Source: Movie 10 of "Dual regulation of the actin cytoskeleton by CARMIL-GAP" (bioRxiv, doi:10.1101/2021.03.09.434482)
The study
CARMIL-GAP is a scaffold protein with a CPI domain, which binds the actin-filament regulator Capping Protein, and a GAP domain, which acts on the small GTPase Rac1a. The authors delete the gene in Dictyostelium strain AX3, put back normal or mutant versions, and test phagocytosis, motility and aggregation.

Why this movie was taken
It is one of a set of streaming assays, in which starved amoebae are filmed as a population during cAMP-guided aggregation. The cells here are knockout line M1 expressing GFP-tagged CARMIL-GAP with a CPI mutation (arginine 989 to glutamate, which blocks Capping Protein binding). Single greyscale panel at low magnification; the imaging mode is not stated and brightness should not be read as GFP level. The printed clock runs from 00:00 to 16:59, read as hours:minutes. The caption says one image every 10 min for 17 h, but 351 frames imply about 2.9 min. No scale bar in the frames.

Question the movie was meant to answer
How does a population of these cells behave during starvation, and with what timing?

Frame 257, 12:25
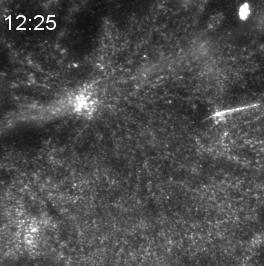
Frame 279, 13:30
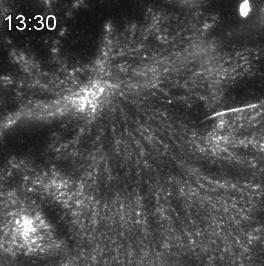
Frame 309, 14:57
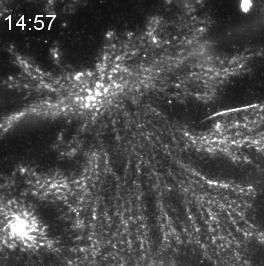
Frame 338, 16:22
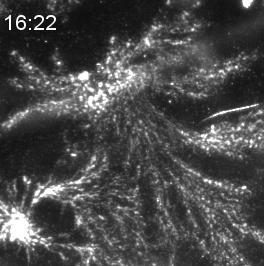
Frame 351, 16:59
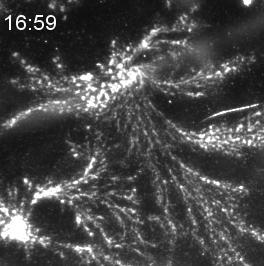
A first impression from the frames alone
Cells lined up toward one centre turn and feed its rival late in streaming. Seen: after about 15:12 the bank beyond the cleft condenses into a branched stream toward the lower centre. By 16:22 nearby fan files turn sideways into it and a second branched stream comes in below the clearing. Earlier the cleft looked like a territory boundary. Per the notes, by 14:57 the lower centre cycled every 12-13 min and the fan about every 17 min. Known: in excitable media the faster source invades the slower one's territory. Inference: frequency competition re-steers cells that are already polarised and streaming, so territories stay negotiable when cells carry a scaffold blind to Capping Protein. Loosening of the upper centre is an alternative cause.

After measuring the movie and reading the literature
Streaming amoebae turn toward a rival centre
In one film, starving amoebae already lined up toward one gathering point turned, in an advancing front, toward a neighbouring point, probably because signal waves from the neighbour's side had become more frequent, and a similar turn in one film of cells rescued with the normal protein shows that it is not peculiar to the mutant.

What cannot be shown comes first. Individual cells, about a pixel wide, were not tracked; cAMP was not imaged; waves from the lower centre were detected at only 8 of 24 grid points; and the data cannot order wave loss strictly before cell turning (19 of 25 points for, 6 against). The turn is seen. Its cause is inferred.

Two centres share this field of starving amoebae, a large upper one with a fan of cell files and a smaller one at lower left behind a dark cleft. File axes near the cleft lay closer to the lower centre's direction at 3 of 30 points before frame 310 and at 23 of 30 at the end. Texture that drifted toward the upper centre began drifting toward the lower at 25 of 25 points in that block and at 0 of 4 just beyond it. By the last window 6 of 23 points again favoured the upper direction, mostly near the clearing. The change swept outward as a front from about frame 298 to 331, at 2.5 px per frame (R2 0.97), earlier in onset than the reader thought.

Brightness waves offer a cause. Until about 14:57 they ran from the upper centre. Their limit then retreated toward it, and late waves on the near bank ran the other way. Periods began near 14 min on both sides. The lower centre quickened to about 9.4 min while the fan slowed to about 16, and the captured sector reached 9.9. Yet fast peaks beat the shuffled level in only 2 of 4 lower-side regions at the end, and the observed front is slower than the predicted 3.4-4.5 px per frame, though its direction fits. The upper centre kept emitting strong waves near its core, which makes its collapse less likely. Mechanical pulling remains possible.

The proposed link to Capping Protein is untested. Movie 5, with the normal protein, shows a flow switch toward a later centre at 11 of 16 points, so the mutation is not required for such a turn. Movie 3 showed none by eye; Movies 4 and 9 had no large centres.

The paper does not discuss this, though Fig. 6 contains stills. PMC4938087 already shows wave territories invaded by faster centres with the same moving collision point; a model and optogenetics agree. What is left is one measured case of streaming cells turning: a new instance of a known kind, of modest interest.

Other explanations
1. U weakened or broke up and let cells go (about 12%). For: its aggregate loosens into clumps and shifts right; semblance on the lower part of the U path falls to 0.47-0.64 late. Against: 0.83-0.90 on the upper part through frame 351, a 15.7 min rhythm 1.85-2.27 times null, and cells at x=165 still move to U.
2. Mechanical pull, sheet tearing or contact following (about 12%). For: cells beside the cleft turn first, the front stops near x 150-165 where a dark gap opens, and L waves are faint during the turn. Against: the wave boundary retreats in parallel and late bank waves reverse. No test separates these.
3. Waves circulating round the clearing are the fast source (about 7%). One arm round a 138 px rim at 12.5 px/frame would need about 32 min; 9.5 min needs about three arms. Rim phase was not measured.
4. The streams hold only cells never aimed at U (about 3%). Against: flow and axis change sign at the same places; not excluded cell by cell.
5. Drift, splice or scaling (about 1%). Against: stable fibre, unaffected far fan.

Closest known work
PMC4938087 (opened, passages): nearest. Dictyostelium under a latrunculin gradient; a kymograph shows 'a clear invasion of wave territory', the collision point moves toward the low-frequency centres (about 6 against 7.4 min), with the same mechanism stated. Same: boundary retreat toward the slower source. Differs: early wave stage; in the passages read, no turning of streaming cells. Left as new: a measured front of cell-flow turning after streams have formed, in one event.
PMC6408547 (opened): model in which higher-frequency centres dominate, said to match experiment.
PMC10027319 (opened): an optogenetic centre that missed waves was 'taken over'; faster pacing entrained cells and merged several aggregates. That is close, but imposed.
PMC8601469 (opened): waveform competition in general.
Lee, Cox and Goldstein 1996: seen only as a reference. PMC6478855, PMC2699541, PMC4643012: openings only.

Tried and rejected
- One-frame correlation: reversal visible in numbers, arrows too small; lag 3 used in a check.
- Neighbour-point wave direction in the captured sector after frame 314: mean cosine 0.36-0.39 from U, 0.16-0.20 from L on 10-12 points; inconclusive.
- Strict order of wave loss before turning: 19 of 25 for, 6 against, windows too long; not claimed.
- Wave-loss front: 2.82 px/frame (2.31-3.55), R2 only 0.68; supportive but loose.
- Single-region spectra unstable, replaced by multi-pixel spectra with a shuffled null. The reader's 12-13 against 17 min is roughly right before 14:57 (13.0 then 11.0, against 16.6-16.9).
- By eye, U's bands also look closer together after about frame 340 (a check picture), which would narrow the frequency gap; not measured.
- Movie 5 periods (6.5 against 9.1 min) rejected as too near the sampling limit and null.

